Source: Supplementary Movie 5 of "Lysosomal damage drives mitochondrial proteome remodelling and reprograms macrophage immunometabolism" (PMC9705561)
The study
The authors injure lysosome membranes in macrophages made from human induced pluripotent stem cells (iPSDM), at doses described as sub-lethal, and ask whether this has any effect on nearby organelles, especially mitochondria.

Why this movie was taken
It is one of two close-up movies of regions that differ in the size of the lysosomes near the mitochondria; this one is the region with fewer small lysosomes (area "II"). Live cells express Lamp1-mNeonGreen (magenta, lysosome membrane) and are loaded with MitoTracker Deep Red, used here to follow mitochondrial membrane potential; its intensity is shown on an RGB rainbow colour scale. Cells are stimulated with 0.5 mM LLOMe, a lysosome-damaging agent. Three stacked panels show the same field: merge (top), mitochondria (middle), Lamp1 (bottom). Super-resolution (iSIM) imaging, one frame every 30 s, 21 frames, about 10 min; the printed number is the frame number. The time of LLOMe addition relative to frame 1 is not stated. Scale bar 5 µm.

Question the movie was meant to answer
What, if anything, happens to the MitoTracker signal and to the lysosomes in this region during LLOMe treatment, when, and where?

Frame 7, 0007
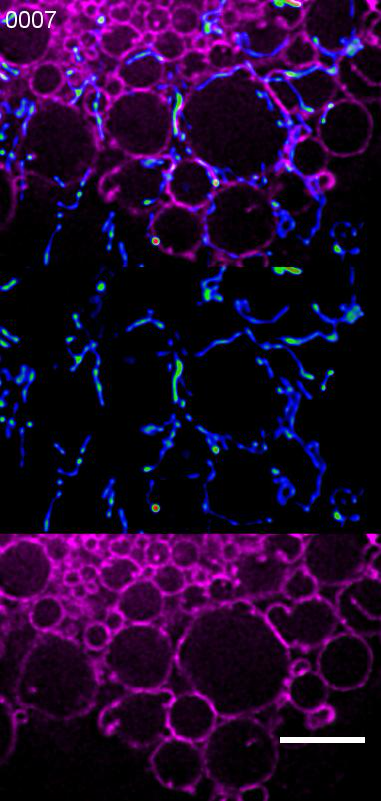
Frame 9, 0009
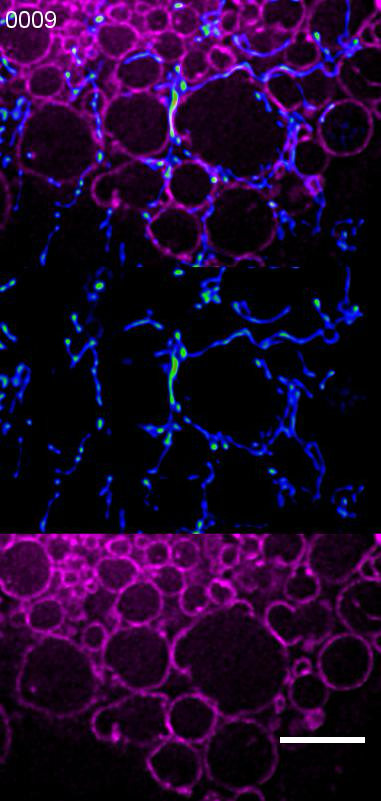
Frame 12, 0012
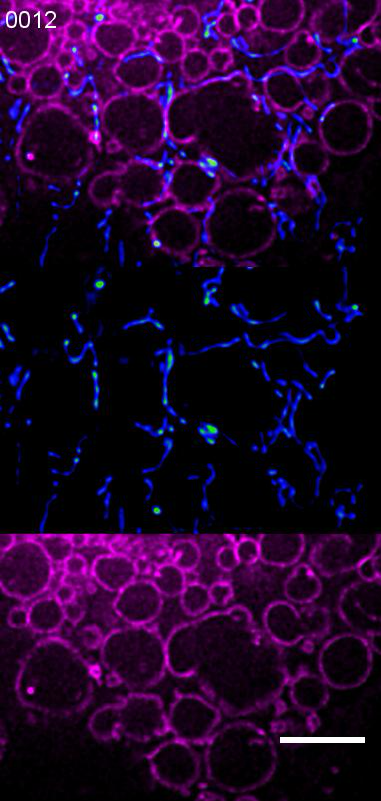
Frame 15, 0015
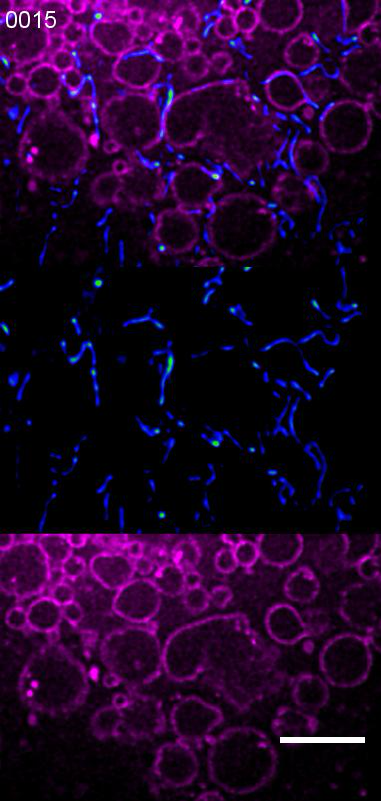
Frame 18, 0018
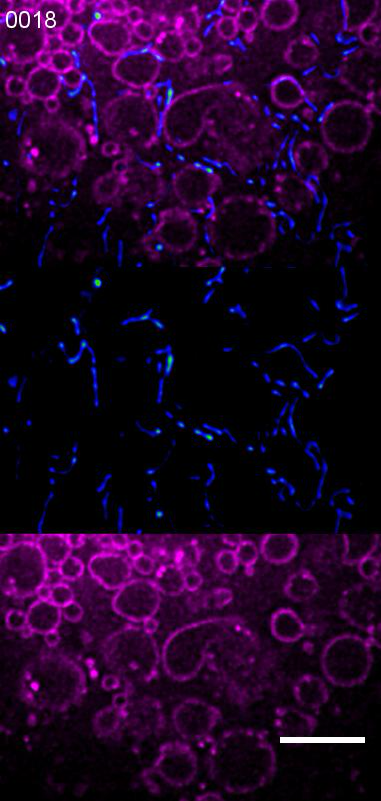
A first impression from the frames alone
Lysosomes take the same course one after another: a membrane curl grows into a hook, then encloses a teardrop lobe while the rest turns to Lamp1 haze. Seen: the upper-right neighbour forms a Lamp1 hook at frames 6-7, a C shape by frame 12 and a closed, tailed ring by about frames 14-18. The largest repeats this later: a nub at frame 9, a hook at frame 12, a rising smooth wall at frames 15-18 and a nearly closed teardrop at frame 21. The lower-left lysosome carries a curl from about frames 5-7. Known: a closed membrane that loses volume has excess area and can fold inward. Inference: orderly infolding or partition, keeping one tight compartment while the rest slackens, would be an unusual way to survive injury. Alternatives are stalled fusion, a neighbour denting the lysosome from outside the plane, or the focal plane sliding across an already lobed cap.

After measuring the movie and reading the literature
Drug-treated lysosomes fold into sharp and hazy parts
In one macrophage given a lysosome-damaging drug, six swollen, round lysosomes each fold inward and come to show, in a single imaged slice, a sharp-walled part beside a hazy part; what causes this, and whether the sharp part is sealed or spared, was not tested.

Limits first. Everything here comes from one treated cell filmed in one plane. The tests that would settle the matter (z-stack, lumen dye, damage and repair markers, vehicle and further cells) are not in the data, so cause and fate are untested.

What is seen: enlarged lysosomes that are smooth circles in frame 1 later fold inward. Six show a sharp-walled part beside a hazy part, three of the four named in this movie and three elsewhere in the same cell in Movie 3. The lower-right lysosome does not; it contains debris and stays round. I did not count all enlarged lysosomes, and others behave differently: one beside the bean vanished without a lobe and one stayed notched without haze.

The contrast between the two parts was measured in five and is clear in three. In the largest lysosome, right-hand wall sharpness falls by more than half between frames 11 and 13 while the left wall holds; the upper-right one hazes on one side while its hooked lobe stays dark. The Movie 3 bean is strongest: one half brightens and is gone by about frame 15 while the other remains closed, and four neighbours change radius only 4-13%. But fading is clear only in that one. Haze persists in the largest, upper-right and 'top' lysosomes, and the upper-right ring finally fills in too.

That keeps focus as a serious rival. Round lysosomes shrink and blur together late in the movie. I favour slackening lysosomes folded around an outside restraint (about 45%) over optical sectioning of lobed caps (about 30%), because adjoining parts diverge and onsets are staggered.

Mitochondria are only a lead. In the upper-right lysosome the later dividing wall lies within about 0.1 um of where a strand lay several frames before, but the strand arrived after the hook began. Across six notches, four are no closer to mitochondria than much of the outline, including that lysosome's own notch.

Fig. 4l shows these shapes without comment, and its text concerns mitochondrial potential. Its time labels appear not to match 30 s frames. Supp. Fig. 6, with no LLOMe in the legend, shows smooth-walled lysosomes but is not a matched control. The nearest paper opened describes invaginating yeast vacuoles; lysosomal microautophagy and LLOMe membrane bending are smaller-scale relatives. What remains new is descriptive. Closure in 3D, partition and survival of the sharp part are not supported.

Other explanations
1. Focal plane or lysosome height shifting across already lobed caps, about 30%. For: general shrinkage and blur; the kept ring also fills in; haze persists in 3 of 5 as an en-face cap would. Against: bean neighbours barely change, onsets are staggered, adjoining parts behave oppositely. Needs a z-stack; not excluded.

2. True partition or fission into an intact and a failing daughter, about 10%. For: the bean persists closed to frame 21 while its other half goes. Against: seen clearly in 1 of 5 measured; no lumen or neck evidence.

3. Another lysosome rising into the plane, or stalled fusion, about 10%. Against: single circle beforehand, continuous wall in the upper-right case. Wall continuity was not traced in the other five.

4. Membrane domain separation, about 5%. Precedent in yeast vacuole; no second membrane marker here.

Bleaching or display scaling: unlikely, mean Lamp1 signal stays 43-48 over frames 3-21.

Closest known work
Nearest opened: PMC10533490 (passages). Heat-stressed yeast vacuoles form membrane domains and invaginate. Same: stressed vacuolar membrane folds inward. Differs: yeast, heat, hours, no hazy part. Left as new: description of whole LLOMe-treated macrophage lysosomes folding into sharp and hazy parts within the movie, six in one cell.
PMC10702834 (passages): ESCRT microautophagy repairs lysosomes, with internal vesicles in swollen endolysosomes; small vesicles, not whole-organelle folding.
PMC12871838 (passages): LLOMe aggregates bend and rupture lysosome membrane in cryo-ET; same drug, much smaller scale, reports swelling.
PMC11698090 (passages): lysosomes lose acidity at individual times after LLOMe; same staggered fate, no shape course.
PMC11245118 (search abstract only): ER-associated actin marks lysosomal fission sites.
PMC10859933 (search abstract only): osmotic cycles remodel protein-free giant vesicles.

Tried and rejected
Mitochondria at notches as a rule: 2 of 6 close, 4 of 6 not. Haze always fades: only 1 of 5 clearly. Universal course: one lysosome vanished without a lobe, one stayed notched without haze, one stayed round. Focus alone as full explanation: real general blur, but it does not fit the bean and its neighbours. Automated solidity (Movie 3 median 0.96 to about 0.89) not used, since segmentation merges lumens. The radius fit of the largest lysosome and of one bean neighbour after frame 14 is unreliable. Bleaching/display scaling: no.

